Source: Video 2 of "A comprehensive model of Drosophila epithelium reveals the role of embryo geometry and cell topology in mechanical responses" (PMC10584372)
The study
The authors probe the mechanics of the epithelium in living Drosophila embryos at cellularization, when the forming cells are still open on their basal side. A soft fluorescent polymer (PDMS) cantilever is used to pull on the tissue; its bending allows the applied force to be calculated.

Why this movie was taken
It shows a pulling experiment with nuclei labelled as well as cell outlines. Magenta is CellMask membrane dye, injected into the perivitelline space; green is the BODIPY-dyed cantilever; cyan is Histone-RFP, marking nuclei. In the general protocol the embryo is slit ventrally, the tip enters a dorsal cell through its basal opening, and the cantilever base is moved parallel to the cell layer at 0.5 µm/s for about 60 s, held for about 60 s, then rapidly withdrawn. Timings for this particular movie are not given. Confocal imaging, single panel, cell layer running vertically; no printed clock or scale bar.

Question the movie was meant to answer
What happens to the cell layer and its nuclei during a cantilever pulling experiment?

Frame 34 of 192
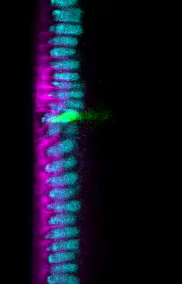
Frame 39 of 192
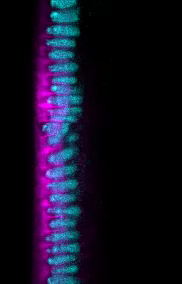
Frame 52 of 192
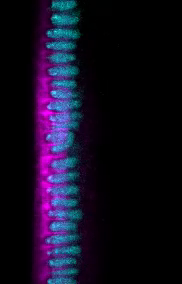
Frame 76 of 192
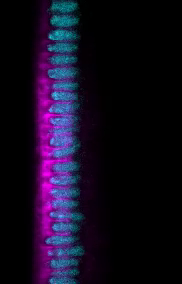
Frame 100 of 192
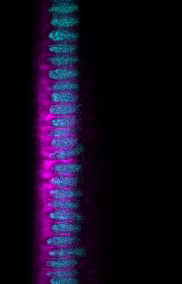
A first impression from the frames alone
A nucleus appears draped under an unfinished furrow tip, then withdraws and straightens. Seen: after withdrawal, two Histone-RFP lobes are joined on their basal side. A CellMask line enters between them from the apical side, most clearly in frames 44-66. The join dims, and by about frame 100 one lobe is a separate slanted rod. Established: cells are still open basally, so a nucleus could physically pass beneath a furrow. Inference: the hook opens apically, but the cantilever entered from the basal side. A nucleus simply moulded round the tip should open the other way, so the bend is more likely caught on the lateral membrane tip. A nucleus would then have partly crossed into a neighbour's territory and returned before the furrow could trap it. Two overlapping nuclei remain possible.

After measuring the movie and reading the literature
Apparent hooked nucleus is two touching nuclei
In one fly embryo, what looks after probe withdrawal like one nucleus hooked round a growing cell wall carries the signal of two neighbouring nuclei pressed together, which come apart as the bent wall between them straightens.

What cannot be settled comes first: this is one event in one embryo and one optical plane, with no furrow-tip or nuclear-envelope marker, so the exact position of the wall tip is untested.

The first reader saw a hook-shaped nuclear body where the probe had been and proposed that one nucleus had been caught over an unfinished furrow. The shape is there. From frame 36, the first image without the probe, a Histone-RFP body open apically recoils with the tissue and resolves into two rods by frames 88-100.

It is not one nucleus. In 21 of 21 unique frames from 36 to 66, the hook carries 1.77-2.12 times the signal of a control nucleus. None of 238 single-nucleus windows exceeds 1.26, while 196 neighbouring pairs span 1.40-2.29. The row has 23 nuclei at the start and 23 at the end, although automatic counts dip to 20-22 while nuclei are squeezed or covered.

The membrane line is the wall between these two cells. Its basal part is bowed in the pulling direction and flattens between frames 72 and 132. Over the same period the lower nucleus loses its tilt, from 15-17 degrees to about 2; the nucleus below leans the same way but less, and the upper one shows no consistent tilt. Video 1, with membranes only, also shows slanted walls near the contact that mostly recover.

The simplest explanation, inferred rather than tested, is that the cantilever displaced the basal part of the neighbouring wall most, laying the lower nucleus along it and against its neighbour. That gives an apical opening without snagging.

One measurement favours a weaker form of the reader's idea. In frames 44-72 the wall between the two nuclei is visible only to x=56-64, whereas four walls below reach 66-84; it catches up by frames 84-96. The two bases are merged in frames 50-62. A slanted wall leaving the focal plane would look like this, but so would a nucleus briefly passing under a displaced tip. I give that 15%.

The Video 2 caption already says nuclei deform and recover; none of the nine figures I viewed shows labelled nuclei or this event. The nearest other paper, PMC3310051, reports nuclear size changes under magnetic force in fly embryos. What remains new is small: this hook is two nuclei, and they part as their shared wall straightens.

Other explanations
1. One nucleus draped under a furrow tip (first reader): about 2%. For: the hook shape. Against: signal 1.77-2.12 against a single-nucleus maximum of 1.26; same count before and after.

2. Two nuclei, with B's basal end truly passing under A's wall tip and returning: about 15%. For: merged bases in frames 50-62; A/B wall visible less deep than four control walls in frames 44-72, catching up by 84-96. Against: once the wall is visible along its length, B lies on its own side of it; a sharply slanted wall would also fade from a single optical section.

3. Two nuclei overlapping only in depth, no contact: about 6%. For: faint basal patch, compressed tissue. Against: wall and nucleus straighten together.

4. Bleed-through, bleaching or duplicate frames: under 1%. The hook persists more than 25 unique frames after the probe has gone and moves with the tissue; signal is scaled to nuclei in the same frame.

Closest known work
PMC10584372 (source; text passages and nine figures opened): same movie; states that nuclei deform and recover. Left as new: the hook is two nuclei, and their separation accompanies straightening of the wall between them.

PMC3310051 (opened at passages), nearest other paper: magnetic-tweezer force on Drosophila embryos changes nuclear size reversibly or irreversibly and displaces nuclei. Differs: nuclear area and position under sheet-scale force, no wall between two nuclei.

PMC11450824 (opened at passages): crowded germband nuclei deform and disperse apico-basally. Differs: later stage, endogenous forces.

PMC12324375 (opened at passages): nuclei move basally during cellularization; furrow regression in mutants gives multinucleate cells. Differs: genetic, not a mechanical pull.

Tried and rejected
Single bent nucleus: rejected. Start at frame 34: the probe is still in place. First crops cut off the basal half, redone wider and co-moving (9, 11). My earlier view that the missing basal wall was only weak dye was withdrawn: four control walls are visible deeper. The ridge-rise values in a check are noisy and were not used; the wall's bow rests on a check. Splitting A from B by a valley was not trusted before frame 66. Video 1 orientations near the probe while it is in place are dominated by other structure and were not used. No clock, so no rate is claimed. Searches for nuclei slipping under furrows gave no direct match (15, 16, 23-25, 29).

